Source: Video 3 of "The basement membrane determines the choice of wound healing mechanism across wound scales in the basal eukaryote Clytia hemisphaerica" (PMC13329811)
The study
The authors wound the single layer of large, flat epithelial cells (about 50 µm across) covering the top of the bell of the live, transparent medusa. They compare how cells respond to wounds of different types and sizes.

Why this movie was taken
It is a higher-magnification view of micro-wounds, made by pressing gently on the medusa with a cover slip. These small gaps pass right through single cells or lie between neighbouring cells, and expose the basement membrane underneath. Gaps within cells often contain cell debris at the start. No inhibitor is mentioned for this movie. Imaging is DIC (grey relief, no fluorescent marker), single panel, one frame every 5 s, 59 frames (about 5 min). In other figures the first image is 15–30 s after wounding; the exact delay here is not stated. No clock or scale bar is visible in the frames seen. Movies were aligned by software, so black borders and shifts of the picture can be artefacts.

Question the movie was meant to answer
What happens over time at the edges of gaps within cells and between cells, and to any material inside them?

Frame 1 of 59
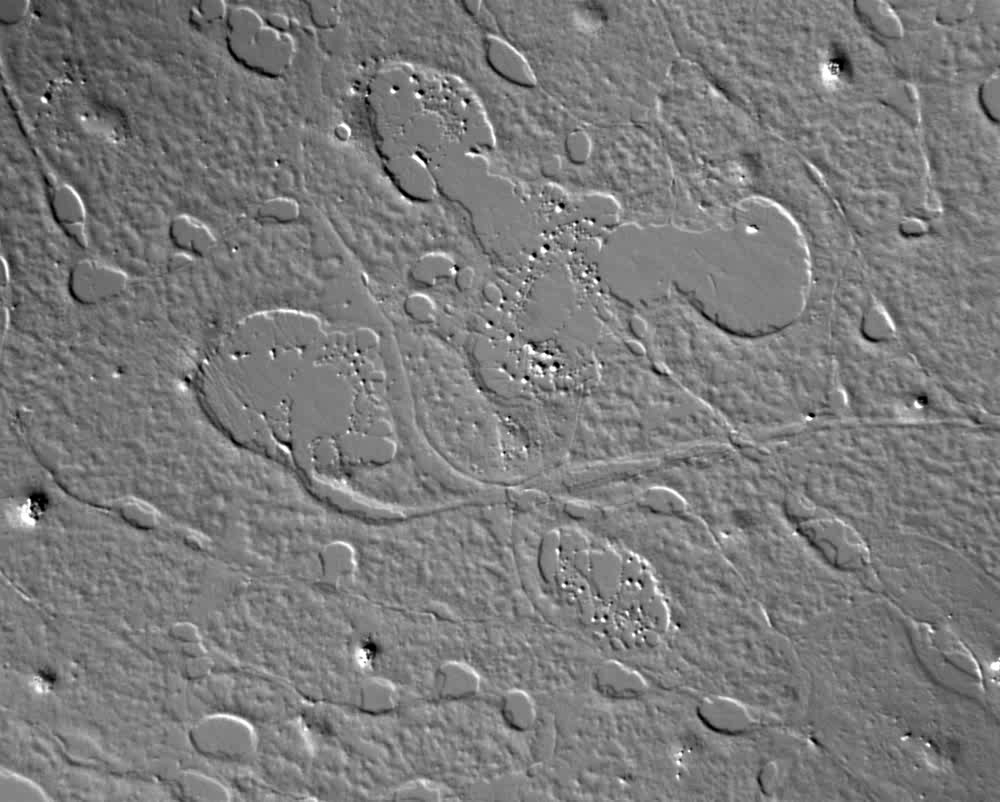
The exumbrellar epithelium of this medusa is a single sheet of broad, very flat cells attached to a basement membrane over the transparent mesoglea. Normally the cells, joined edge to edge, form a continuous barrier. Pressing has broken that barrier in two ways: by separating neighbours at their junctions and by tearing through individual cells. Earlier Clytia work on larger gaps showed marginal cells crawling over the basement membrane with lamellipodia, with actomyosin cables also able to draw edges together. This movie asks whether a torn cell can treat its own interior hole as an edge to close, and what becomes of debris left inside.

The sheet is now freshly damaged and mostly open. Smooth patches, probably bare basement membrane, interrupt the grainy cell surfaces. Many small, rounded gaps sit like beads along thin lines that I read as cell borders, suggesting junctions failed at intervals while the cells stayed joined between them. Larger, irregular gaps hold granules and vesicle-like remnants, fitting torn cytoplasm, although some may span more than one cell. Fine parallel lines beside one large gap may be strained or wrinkled matrix. A single frame cannot show whether any edge is already advancing.

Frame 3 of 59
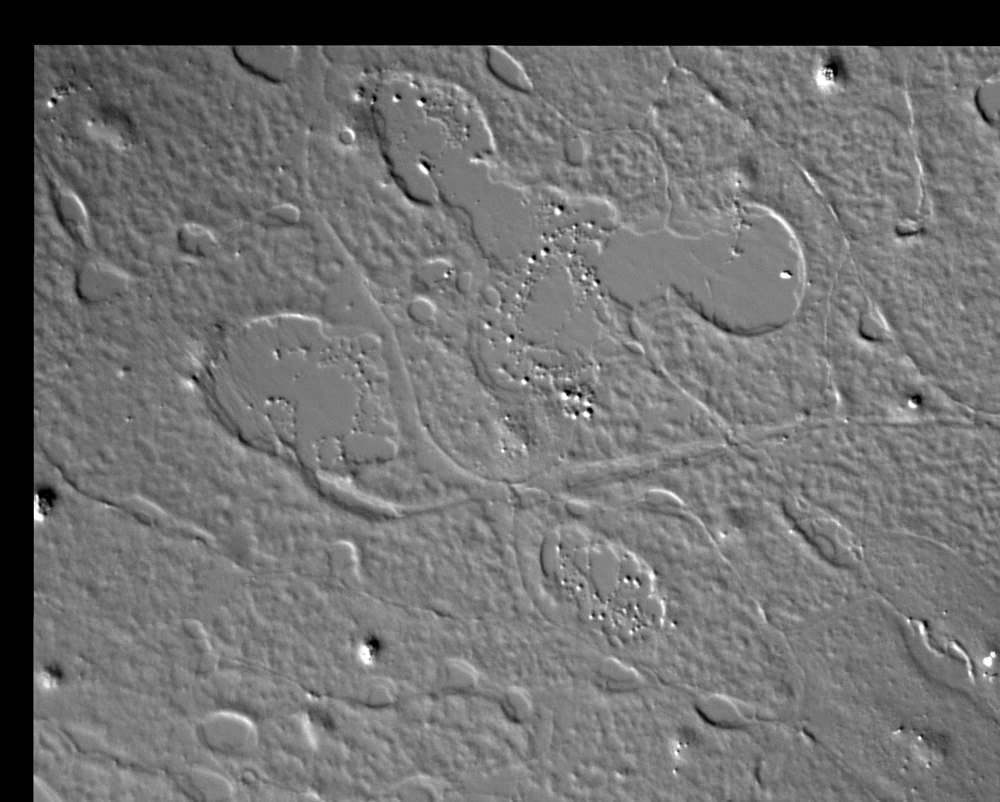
The cells are already crawling into the gaps. Along several borders, rounded openings between neighbours have narrowed to slits or thin seams within 10 s, although elastic recoil after pressing could contribute and slightly softer focus hides the faintest gaps. The larger gaps keep most of their outline, but along the upper margin of the smooth two-lobed gap a thin, smooth sheet with a sharp leading rim lies over the basement membrane. A cell border runs out into that sheet, so at least two neighbours are extending it side by side. This is what a lamellipodium looks like in DIC in other Clytia wounds (PMC5735930).

Debris behaves in two ways. Most granules, including the bead-like ring in the central gap and those in the lower gap, keep their places relative to the cells. A bright clump that started in the central gap, and a speck in the two-lobed gap, instead slide together by the same distance in the same direction, exactly as the image frame does. These pieces are already detached and probably stick to the cover slip while the animal drifts under it, so no cell margin need be pushing them.

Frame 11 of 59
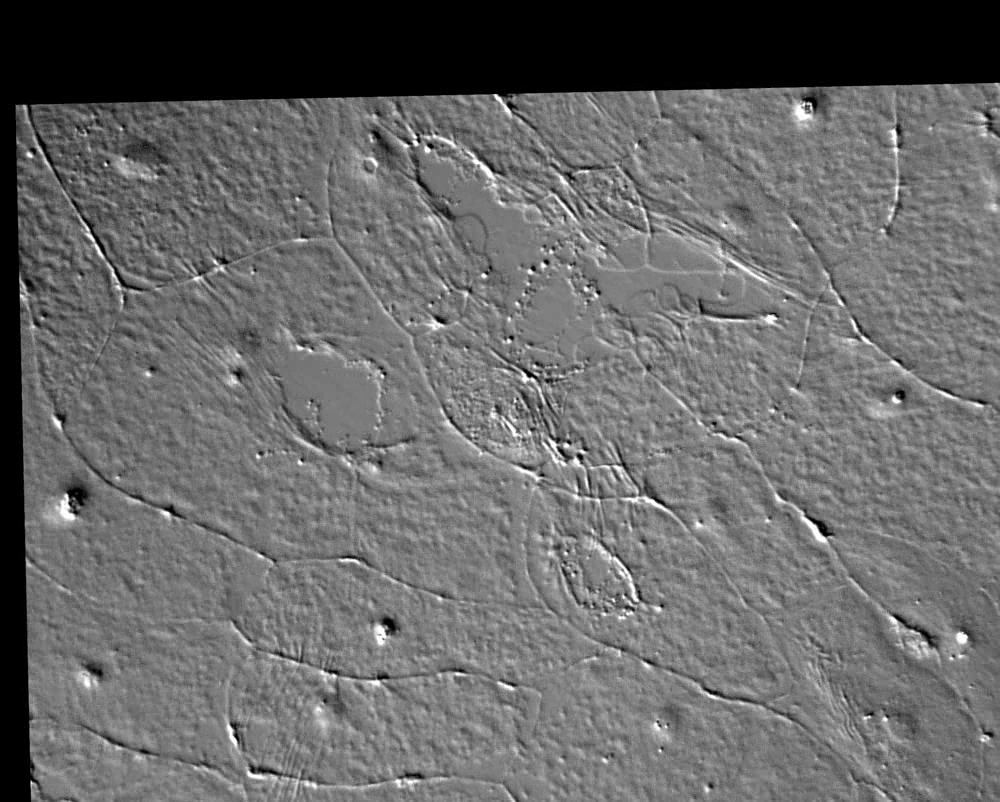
Neighbouring cells have now resealed most of the gaps between them, while lamellipodia are crossing the larger holes. Many border openings were still rounded early in this interval; they collapsed to slits and then seams within about 20 s. A gap where several cells meet closed slightly later, leaving a continuous three-way border.

In the two-lobed gap the thin sheet from the upper margin keeps advancing at a steady pace, carrying the border between its two cells forward, and now covers roughly the upper half of the opening. Rounded lobes push up from the lower margin to meet it, and another rounded lobe starts from the left side of the central wound. The debris-filled hole on the left has lost more than half its area as its margin spread inward, with most granules still lining the bare patch. A few loose specks do not follow this edge and now overlie cell surface.

Fine parallel folds now appear beside several gaps, so the cells are also pulling on the sheet or matrix. Crawling and contraction act together, though elastic relaxation could contribute.

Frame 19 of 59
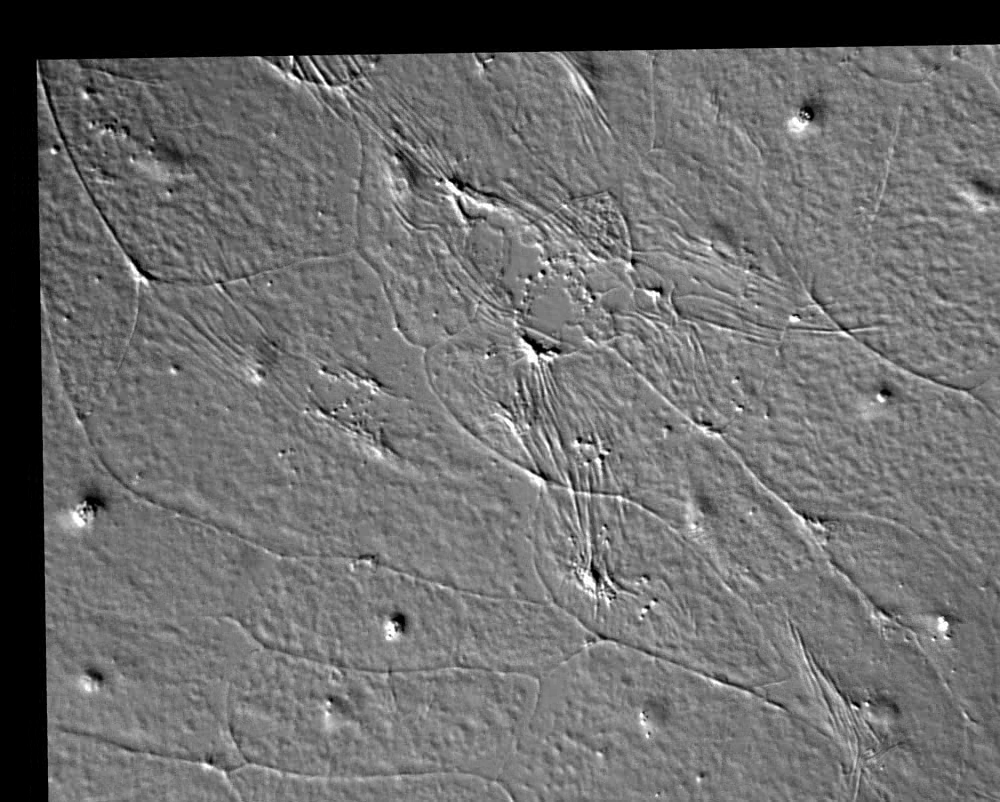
The torn cell on the left has closed its interior hole: bare membrane shrank over about 25 s, then cell surface covered the last patch by about 35 s. A thin sheet with a fine rim advanced inside the ring of granules there, so the lamellipodium moved past debris at the old edge instead of sweeping it all ahead. No new border is visible, unlike the seams between neighbours, so the cell's opposing edges probably merged, although DIC cannot prove membrane fusion. Granules remain in two rows.

In the right wedge of the central wound, the opposing lamellipodia meet along a faint seam and cover it. A large rounded lobe spreads over the left lobe of the wound, but a bead-ringed bare patch persists beside it.

The debris-filled lower gap has collapsed to a compact, puckered spot. Long folds join it to the lower corner of the central wound and cross a cell border, so tension extends beyond a single cell, through junctions or the shared matrix. Folds strengthen as gaps shrink, which favours active contraction following crawling over simple recoil.

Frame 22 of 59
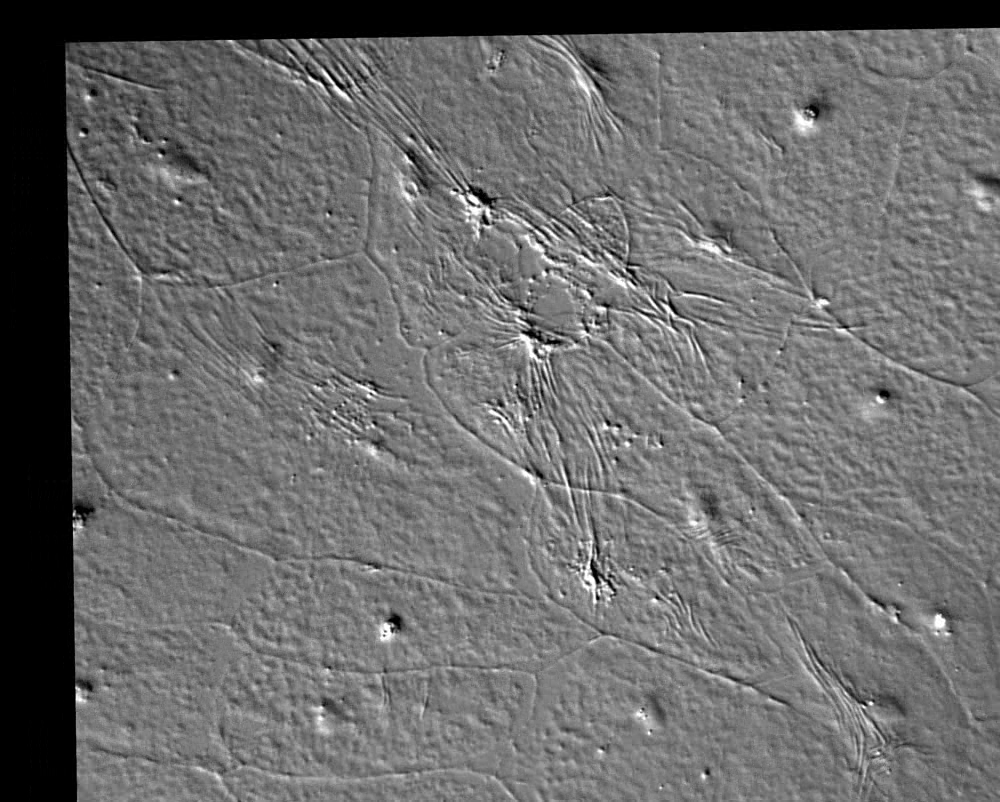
Contraction is building while the cells finish covering the central wound. At the wound's upper-left corner, an open slit has collapsed over 15 s into a compact pucker. The gap beyond it, at the edge of the view, has also folded shut, and a bundle of folds now runs between the two sites. New folds also radiate across the covered right wedge. This pattern fits actomyosin pulling on the cell surface and underlying matrix, though DIC shows the strain, not the motor.

The left torn cell's two granule rows have drawn together into one cluster crossed by fine folds. Its repair site is therefore still compacting after coverage, and the debris there moves with it.

A small leftover defect on a lower-left cell border has flattened into a thin seam. In the central wound the rounded lamellipodium still spreads over the left lobe, leaving only a narrow bare strip ahead of it, whereas the bead-ringed right patch has narrowed only slightly. Crawling and contraction are thus both still at work.

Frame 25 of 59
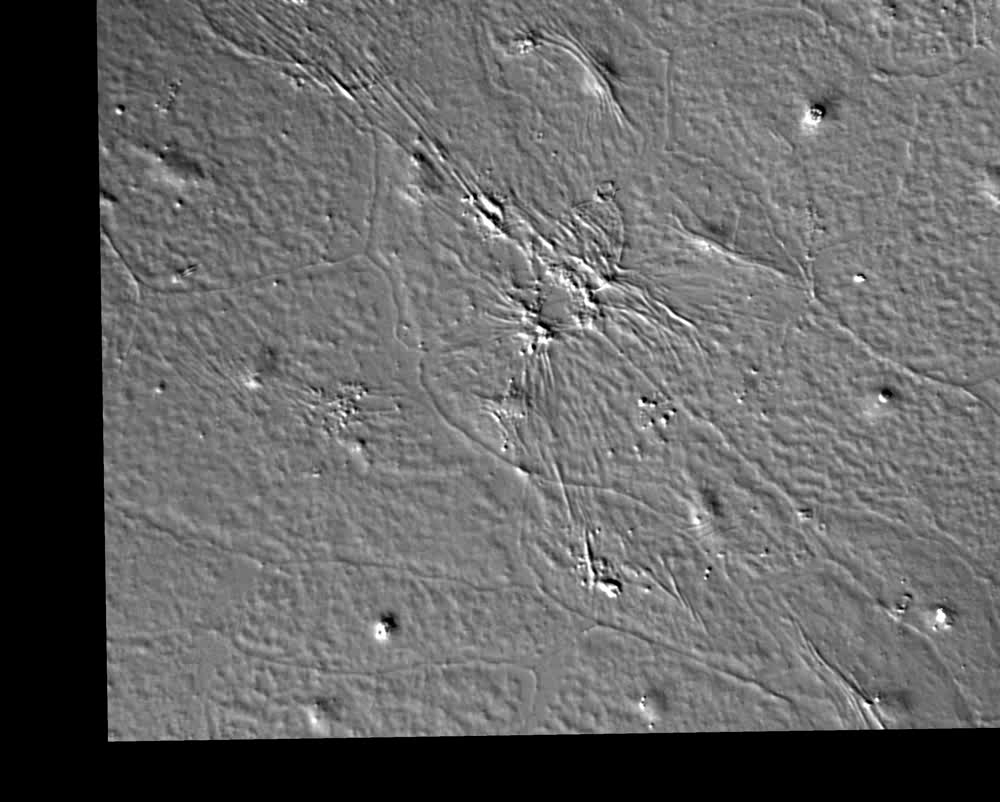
The torn edges of the central wound have nearly finished closing, while the strain around sites already covered starts to ease. In the left lobe, still open at the start of this interval, the lamellipodium reached the opposite side over about 10 s, and the area is now hard to tell from cell surface. The right patch has shrunk more slowly to a small opening crowded by granules, so debris is being concentrated as the edges converge.

The left torn cell keeps compacting its granules into a tighter cluster, but the surrounding folds have faded. Folds across the covered right wedge and between the central wound and lower pucker have also thinned, whereas the upper-left bundle persists. Contraction is probably relaxing locally, or cells and matrix are redistributing the strain; softer focus may exaggerate the loss. With the lamellipodium across the left lobe, the last ringed opening is left to a tightening edge or to advance too fine to see among the granules.

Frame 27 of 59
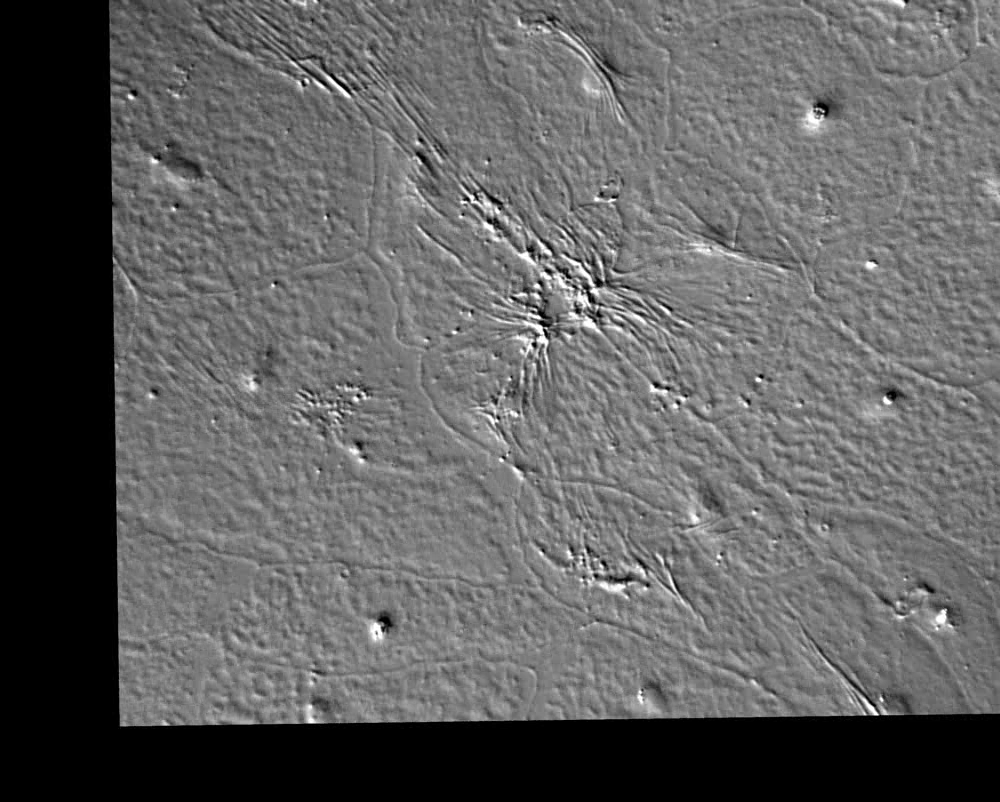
The cells are now concentrating contraction on the last opening of the central wound while older repair sites let go. Over 10 s the bare patch there shrinks further within its ring of granules, and short folds sharpen all around it, including across the right wedge. This corrects my earlier reading of general easing: strain is shifting between sites. A ring of inward folds fits a tightening actomyosin edge, but a contracting surrounding cell cortex could produce the same pattern.

The lower pucker instead loosens. Its compact spot spreads into a band of granules, and the long fold tying it to the central wound, still present after 5 s, is almost gone by 10 s. Such a quick release suggests that local contraction switched off or an adhesion to the matrix slipped. No bare membrane clearly reappears, so the repair seems to hold. The upper-left pucker also unfolds into a row of granules, and the left torn cell's cluster stops compacting and spreads slightly.

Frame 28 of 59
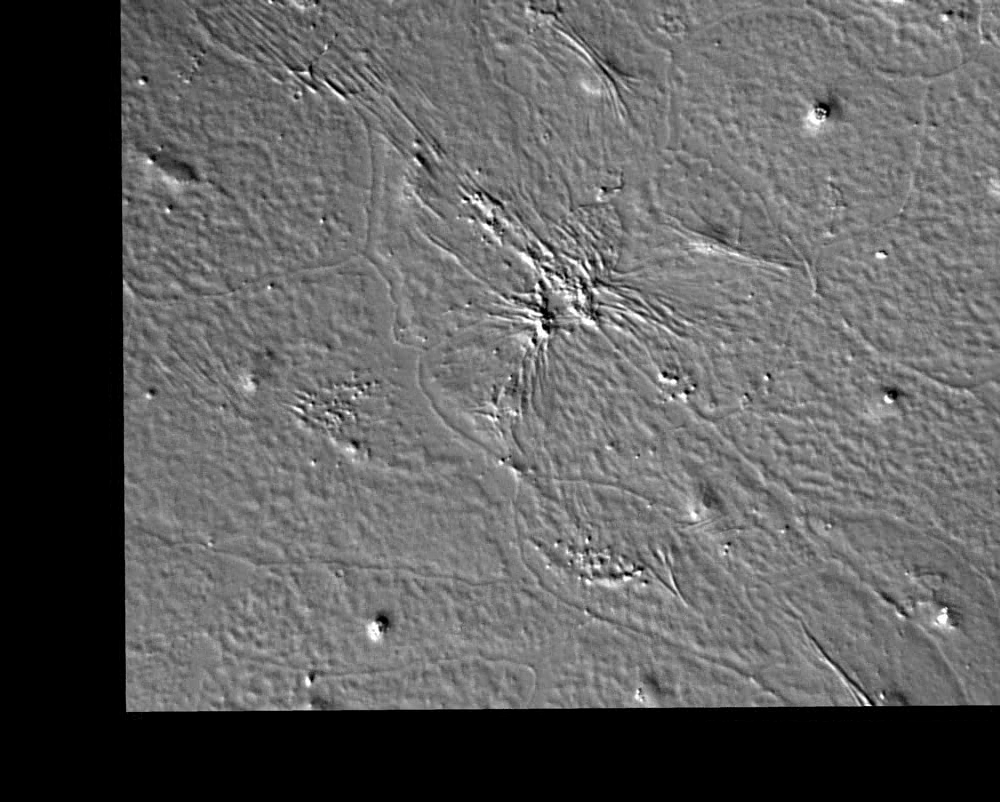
The last opening of the central wound is still being pulled shut, while the lower repair site keeps releasing. In these 5 s the bare patch inside its granule ring shrinks a little more, to a spot I can barely separate from the debris crowding it. The folds converging on it and the bundle toward the upper left persist, so tension there is sustained rather than a brief twitch.

At the lower pucker, the creased edge opens into a loose oval of separate granules, and the fold beside it shortens. The cell has probably relaxed its local contraction, letting the compressed surface flatten again, though slipping adhesions would look similar. No smooth bare membrane appears among the granules, which supports a repair that holds without continued puckering, with debris still retained there.

The left torn cell's granule cluster changes little, and the resealed borders around it stay continuous.

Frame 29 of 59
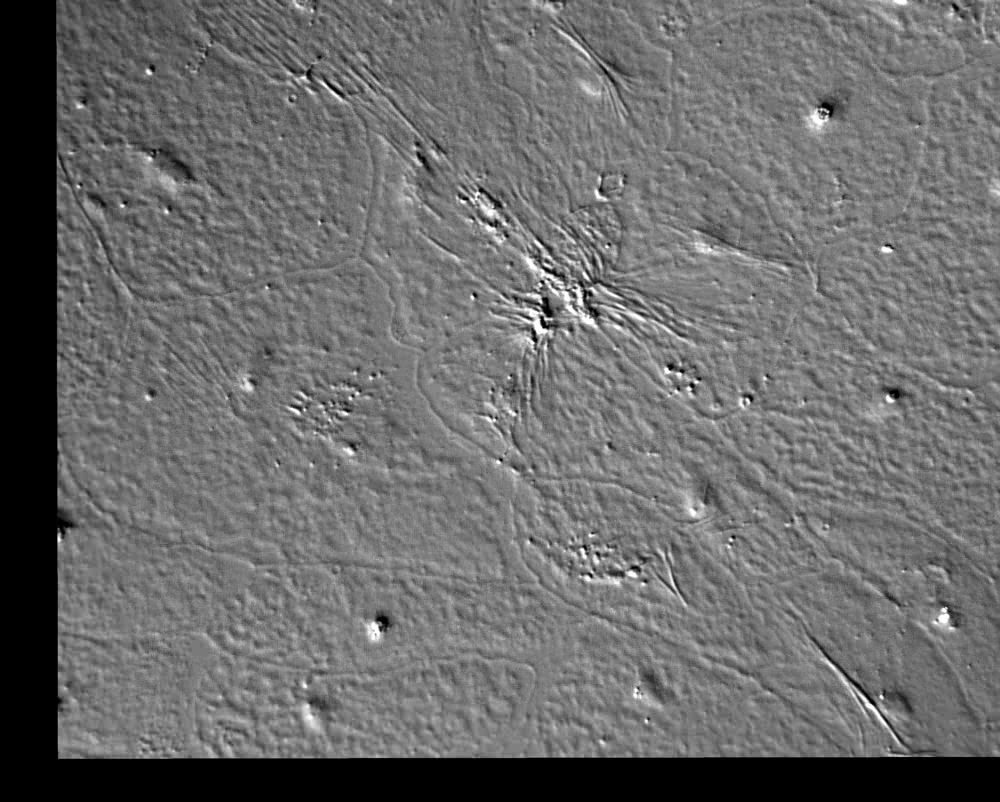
The torn cell edges at the central wound keep converging. Within 5 s the last smooth spot narrows further among its granules, but a small patch can still be made out, so closure is close and not clearly complete. The folds radiating from it stay as strong as before, and the bundle toward the upper left persists, so contraction continues up to the end of coverage, as it did at the earlier sites.

The granules just to the lower right of this wound are not part of a relaxing repair: they are the clump that left the central gap at the start, which has kept sliding over the cells with the drift of the preparation. That part of the wound's debris has therefore been shed and probably sticks to the cover slip. The ringed granules at the wound itself stay with the tissue. The lower pucker and left torn cell change little and keep most of their debris.

The shifted view uncovers more epithelium at the left and below, where cell borders run without obvious gaps; this is newly seen tissue, not new repair.

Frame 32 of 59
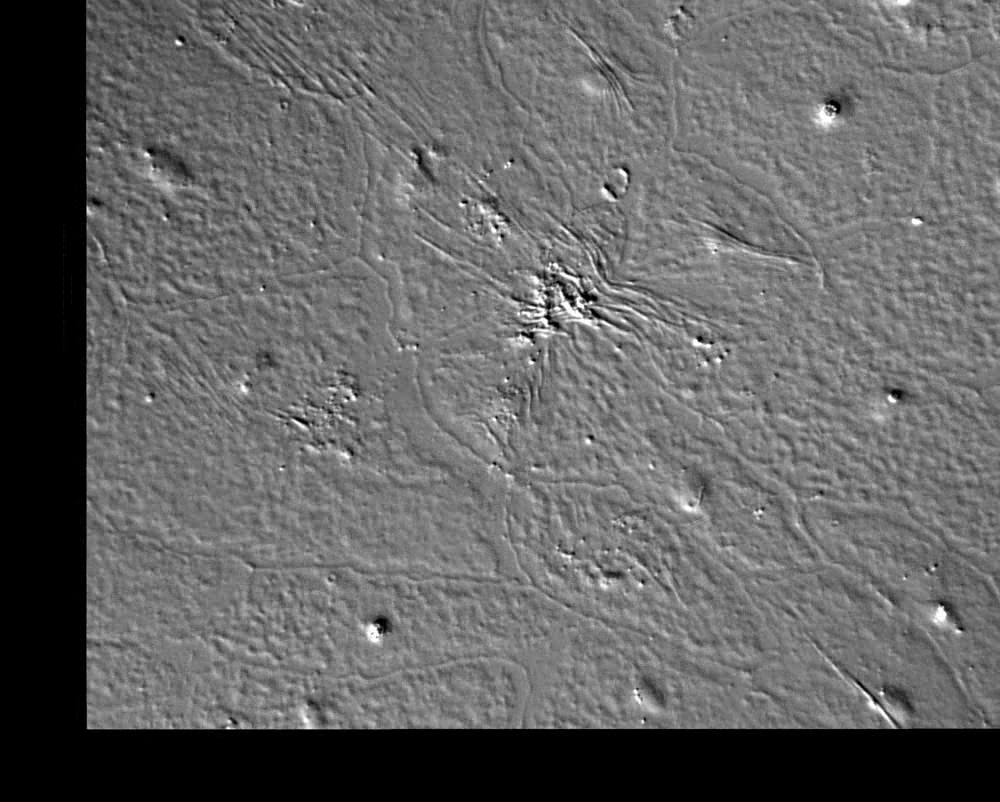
The cells finish covering the central wound and keep holding it under tension. The last smooth spot can no longer be made out after about 5-10 s, as its granules close into one cluster. The surface looks smoother at 10 s only because focus softens; when it returns, the pucker and the folds to the right are as strong as before. Only the bundle toward the upper left has weakened, although a few long folds still run that way. Contraction at this site therefore outlasts coverage.

The lower repair flattens further: its granules scatter and the neighbouring fold thins. A small group of its granules separates over the last 10 s and moves away across the intact cell surface, in the direction in which the clump from the central wound is sliding. Some debris is thus being released from a closed repair to the outside, most simply because the contracting surface has squeezed it out. The rest stays at the repair.

The left torn cell has a short crease beside its granules in the final 5 s, perhaps a local re-contraction.

